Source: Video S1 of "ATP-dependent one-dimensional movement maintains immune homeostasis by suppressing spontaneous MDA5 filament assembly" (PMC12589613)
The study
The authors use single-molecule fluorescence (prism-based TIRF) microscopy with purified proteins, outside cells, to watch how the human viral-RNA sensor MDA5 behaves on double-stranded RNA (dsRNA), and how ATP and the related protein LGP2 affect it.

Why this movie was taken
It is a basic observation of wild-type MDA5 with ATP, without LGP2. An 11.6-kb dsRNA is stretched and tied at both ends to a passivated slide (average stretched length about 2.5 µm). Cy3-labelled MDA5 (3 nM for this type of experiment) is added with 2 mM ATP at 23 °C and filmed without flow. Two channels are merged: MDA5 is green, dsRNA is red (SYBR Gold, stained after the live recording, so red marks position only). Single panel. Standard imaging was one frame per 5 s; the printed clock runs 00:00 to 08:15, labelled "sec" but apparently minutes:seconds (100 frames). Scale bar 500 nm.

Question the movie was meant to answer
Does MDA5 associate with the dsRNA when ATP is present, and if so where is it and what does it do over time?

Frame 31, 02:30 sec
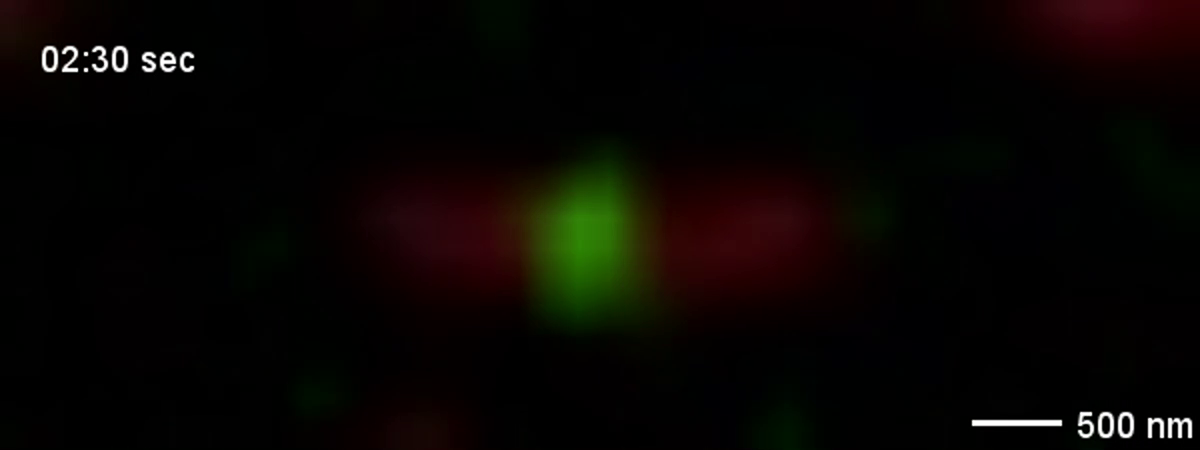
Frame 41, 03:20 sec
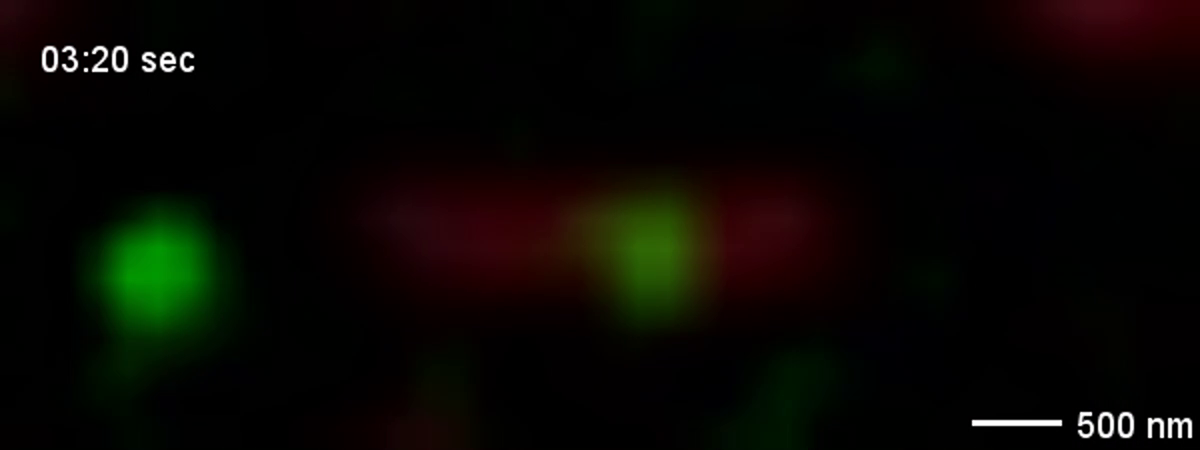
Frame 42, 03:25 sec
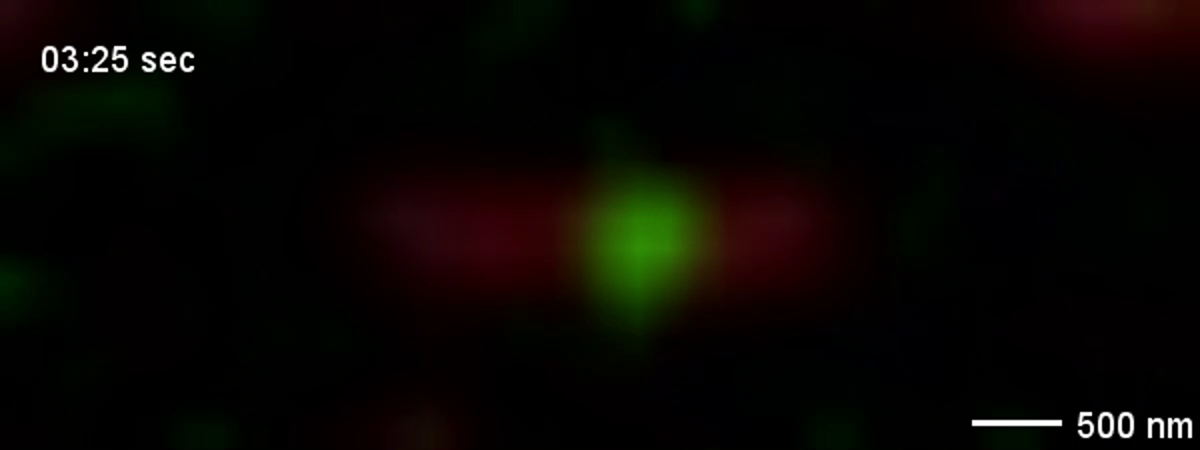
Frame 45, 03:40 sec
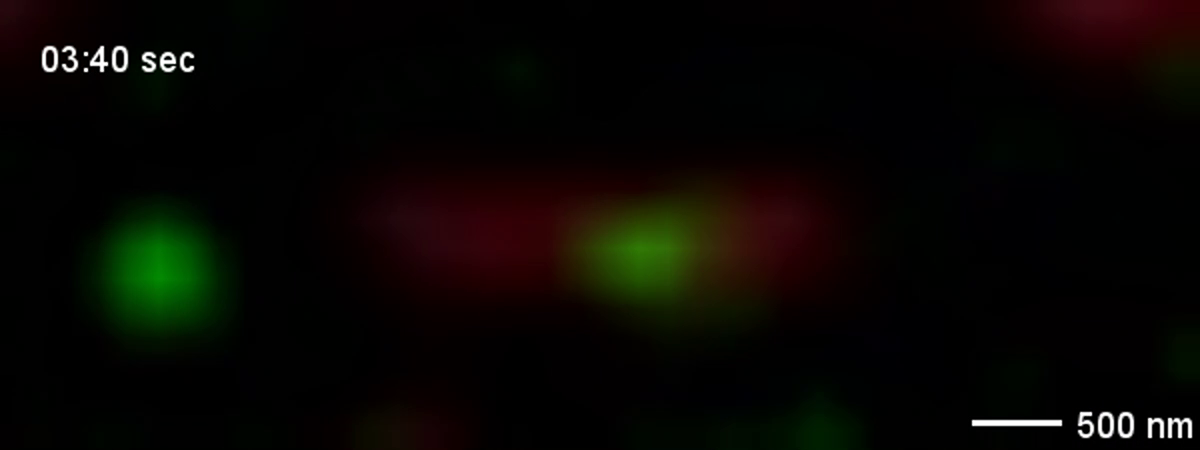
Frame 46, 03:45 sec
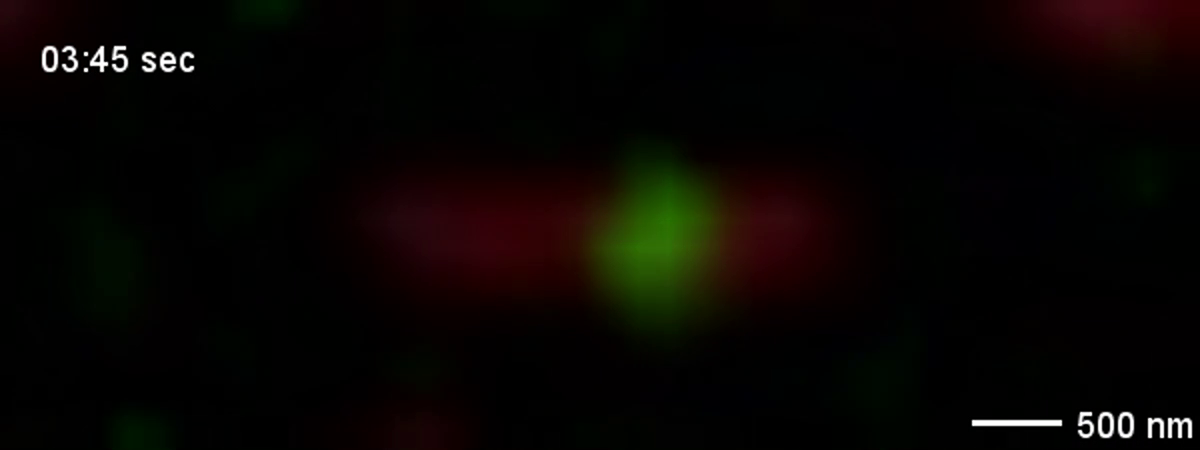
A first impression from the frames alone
MDA5 travels one way along dsRNA for about 1.2 µm at nearly constant speed, without LGP2. Seen: one compact Cy3-MDA5 spot sits near mid-duplex at 02:20 and shifts toward the same end until 06:40, with only small backsteps. By the notes' measurements it covers about 1.2 µm at about 4.6 nm/s (roughly 20 bp/s). The sticky slide site moved less than 0.1 µm, so drift cannot explain the run. Established: MDA5 is a dsRNA-stimulated ATPase better known for static filaments and ATP-linked release. Inference: ATP drives processive translocation of a single molecule or small cluster. Unbiased diffusion with the same step sizes would rarely go so far one way.

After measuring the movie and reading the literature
Immune sensor MDA5 walks along RNA, as published
In the one run this movie shows, a glowing spot of the immune sensor MDA5 lands near the middle of a stretched double-stranded RNA and moves steadily toward one end for over four minutes before vanishing, which is the motor behaviour the source paper reports, although this showcase run is more than twice as fast as the paper's average.

MDA5 is a sensor of viral double-stranded RNA, best known for wrapping it in static filaments. The first reader saw one MDA5 spot travel one way along a stretched RNA with ATP and inferred a motor. The observation holds for this run, 1 of 1 in the movie. The inference is supported, but by the paper's controls: no movie lacks ATP, so the cause cannot be tested in the pixels.

What is seen: the kymograph shows a single straight diagonal from frame 29 to 81. Tracking gives 1.21 µm at 4.59 nm/s, R2 0.993, with equal speed in both halves. Driftless diffusion never produced so straight a track in 20,000 simulations, at any noise level tried; if diffusion is made three times faster, it can reach the slope in 2-4% of cases, but not the straightness. Apparent backsteps, 31% of frame-steps, are near the 28% that noise predicts.

What speaks against: the sticky slide site creeps in the same direction, at 0.17 nm/s overall and 0.26 ± 0.11 during the run. Drift therefore supplies 4-6% of the speed, not the run. The RNA image was taken afterwards and says nothing about drift.

The spot arrives near 5.0 kb and disappears about 240 nm from one end. Near that end it is steadier and brighter, perhaps because slack RNA moves less near its anchor; this is inference. With a clipped display and 50% labelling, a small cluster remains possible. In Video S2, one larger focus also moves one way toward an end, but at about 1 nm/s.

The paper reports that nearly all MDA5 moved one way without reversal. Translocation frequency was 0.114 with ATP and zero without it or with ADPCP. Fig. 1c middle is this run, and Fig. 1d-i plots rates, distances and end release. A later magnetic-tweezers paper cites the translocation as established. The central claim has no novelty.

One mismatch remains. By the paper's formula this run is 21.6 bp/s, while the stated mean is 8.8 ± 3.7 and the drawn wild-type bars stop at 18. The printed kymograph agrees with the movie. Some other example kymographs look as fast by eye, one does not, and a CARD-less MDA5 histogram reaches about 22. Choice of a fast, clear run for display is the ordinary explanation; per-event data would settle it.

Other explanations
(1) Unbiased diffusion, <1%: for it, a faster-diffusing walk can reach the slope (2-4%); against, straightness 0 of 20,000 in all settings. (2) Stage drift as the main cause, <1%: for it, the fiducial creeps the same way; against, only 4-6% of the speed. The red image was taken afterwards, so its stillness proves nothing about drift. (3) Flow or dragged aggregate, about 2%: filmed without flow; the paper shows MDA5 foci meeting head-on from opposite directions. (4) One-sided growth shifting the centroid, about 2%: the spot stays compact, x-width 238 nm against 217 nm at the slide site. (5) Small co-moving cluster instead of one molecule, about 20%, compatible with the motor: for it, brightness rises about 40% and half the MDA5 is unlabelled; against, brightness follows position (rho 0.69), jitter falls, slide-site flashes are equally bright. A second molecule would also give a rise correlated with position, so this stays open.

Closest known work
Nearest: PMC12589613 (source, opened): same run, same claim, with controls; nothing is left as new in the claim itself. PMC13036495 (passages opened; 2026): magnetic tweezers, directional MDA5 assembly, ATP-driven unwinding and compaction; cites long-range translocation of MDA5 monomers as reported; no fluorescent single runs in what I read. PMC10909783 (passages opened): MDA5 ATP hydrolysis displaces streptavidin from dsRNA, explained by footprint expansion; no tracking. PMC10783506 (passages opened): LGP2 translocates on short dsRNA in bulk; different protein. PMC6310684, PMC8602431: abstracts only, filament structures. Left over: only the speed mismatch between showcase run and histogram.

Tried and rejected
Drift as main cause, diffusion, speed change, true backsteps and filament growth: tested, not supported. First tracking script crashed at a crop edge and was rewritten. The MSD fit with free v and D was not used for conclusions; the likelihood fit was. My first Video S2 speed (4.1 nm/s, thresholded centroid on the faint early focus) was unreliable: peak tracking gives 1.5 nm/s for the nearly matching stage, and I withdraw it, with the claim that S2 'slows as it brightens': it keeps about 1.5 nm/s while brightening and slows later. My first statement that drift was under 4% is widened to 4-6%. Clock error as cause of the high speed rejected: Fig. 1c agrees.

